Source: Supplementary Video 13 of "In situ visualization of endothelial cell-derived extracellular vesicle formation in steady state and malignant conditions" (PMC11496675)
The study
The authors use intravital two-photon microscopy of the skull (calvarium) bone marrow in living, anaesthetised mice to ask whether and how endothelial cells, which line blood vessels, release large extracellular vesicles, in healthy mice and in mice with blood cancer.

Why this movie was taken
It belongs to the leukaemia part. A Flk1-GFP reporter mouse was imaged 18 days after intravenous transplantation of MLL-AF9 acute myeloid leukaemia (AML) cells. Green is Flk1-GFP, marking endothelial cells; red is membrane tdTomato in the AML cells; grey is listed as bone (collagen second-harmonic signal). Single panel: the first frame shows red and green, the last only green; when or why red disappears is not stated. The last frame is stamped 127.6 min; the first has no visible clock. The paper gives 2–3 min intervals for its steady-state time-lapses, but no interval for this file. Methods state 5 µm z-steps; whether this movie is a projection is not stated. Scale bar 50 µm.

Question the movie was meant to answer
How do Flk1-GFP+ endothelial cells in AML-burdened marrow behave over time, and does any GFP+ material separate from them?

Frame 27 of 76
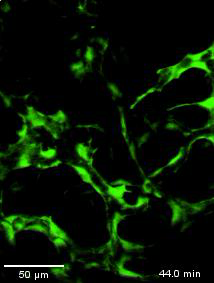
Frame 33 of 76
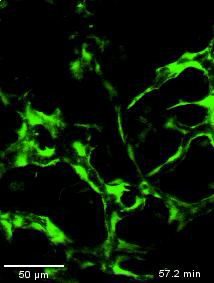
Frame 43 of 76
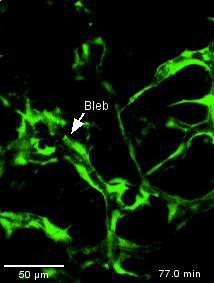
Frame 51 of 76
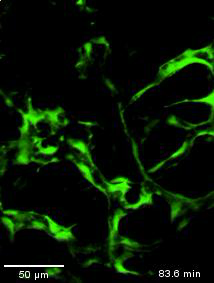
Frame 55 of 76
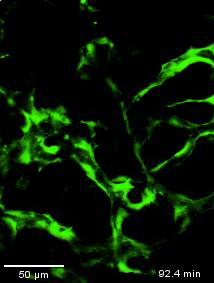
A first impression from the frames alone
An isolated GFP+ speck becomes a bright spur joined to the vessel wall, the reverse order of shedding. Frames: a dim speck of a few micrometres sits apart from the wall from about 42-57 min, roughly 6 µm away at 70 min. It brightens, gains a thin link around 86-95 min, and from about 99 min is a solid pointed spur about 8-10 µm long. The change runs mostly one way over about an hour. Inference: this could be an abluminal sprout whose tip was seen before its stalk, or a detached fragment captured by the wall. It also matters for the vesicle claim, because a body that looks free here proves attached later.

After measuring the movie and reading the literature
Vessel-wall spur may have drifted into view
In one movie a green speck beside a leukaemic bone-marrow vessel later looks like a spur joined to the wall; a change in imaging depth is the likelier cause, though this could not be tested directly, and spiky, sprouting vessels in this leukaemia are already known.

The decisive test, looking for a stalk in planes above and below, cannot be run with the files available. What follows separates what is seen from what is inferred, for one object in one movie.

Seen: a green body on the marrow side of the large vessel's lower wall. It is barely detectable before about 26 min, is separated from the wall at 17 of 17 time points from 46 to 81 min, and is a bright spur joined to the wall from about 99 min. Its peak rises to about 234 grey levels over marrow of 0-2. The first reader's sizes and times are fair. The claim that it begins as a free speck is less safe: a faint streak leads from the wall beforehand, though its link reaches half its peak at only 3 of 9 time points from 26 to 44 min, near the wall's halo. Tip distance does not increase overall between 46-66 and 99-128 min, but the tip does shift about 3.3 µm outward at 86-112 min, so growth is not excluded.

Inferred, about 60%: the spur was already there, partly outside the displayed plane. Fig. 5e labels this field a z stack slice, from 5 µm stacks. Bone spreads down the field in the same 2 of 6 panels in which the spur is clear. The movie drifts about 8 µm laterally, and a new body appears between 99 and 110 min. Several measurements cut the other way. Only 2 of 6 structure regions brighten closely with the spur and two change oppositely or not at all; 74 of 102 tiles are stable; the large vessel partly regains its starting appearance at the end; and the authors may have chosen different slices for the figure.

The main rival, real sprouting, about 34%, would not be new. Duarte et al. (PMC5766835) described barbed vessels, protrusions toward the parenchyma, and sprouts that form and retract in Flk1-GFP calvarium with AML. Capture of a detached fragment, the one unusual reading, gets about 4%.

The effect was not evident in 0 of 4 other time-lapses, of which only one was from an AML mouse, and these were inspected rather than measured. The useful remainder is a caution: a speck that looks free in one slice may be attached out of plane. That is untested here and does not disprove the vesicles marked by the authors.

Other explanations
1) Genuine abluminal sprouting or wall reshaping over about an hour, alone or together with depth change, about 34%. For: sprout formation and retraction toward the parenchyma is reported in this very model (PMC5766835); most of the field is stable (74 of 102 tiles); late outward tip shift of about 3.3 µm. Against: tip-to-wall distance shows no net gain between 46-66 and 99-128 min; a separated tip before its stalk needs an unseen link. 2) A detached GFP+ fragment captured by the wall, about 4%. For: gap at 17 of 17 time points. Against: possible wall-directed streak beforehand (3 of 9 time points at half peak or more), near-constant position, final bulk far above the speck. 3) Display clipping or compression alone, about 2%: black is clipped to 0 and blocks are visible, exaggerating the gap, but cannot create a peak of 234 over a background of 0-2.

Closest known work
Nearest: PMC5766835 (Duarte 2018), opened, passages read. Same: Flk1-GFP calvarium, AML, intravital time-lapse, 'unusually barbed' vessels, 'dynamic subcellular protrusions toward the parenchyma', 'sequential formation and retraction of sprouts', 1-4 µm GFP+ debris. Left as new: only the apparent speck-before-spur order, absent from the passages read; its movie was not seen. PMC5735140 (Reismann 2017), opened, passages read: marrow vessels remodel over hours to months, attributed to probable passive displacement; not single spurs. PMC5598545: abstract in search results only, not opened.

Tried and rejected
Compression as the whole cause: rejected, signal far above marrow. Repeated frames: only at annotation holds, removed. Bleaching: whole-field mean stays about 21-29. Lateral drift: registered out, change remains. One of the authors' marked EVs: rejected by position. My earlier statements that the tip does not advance, and that the object definitely starts attached, are withdrawn as too strong. The ridge-based distances are good to about 2 µm at best. Bone shift was judged by eye, as the figure was not available for measurement.

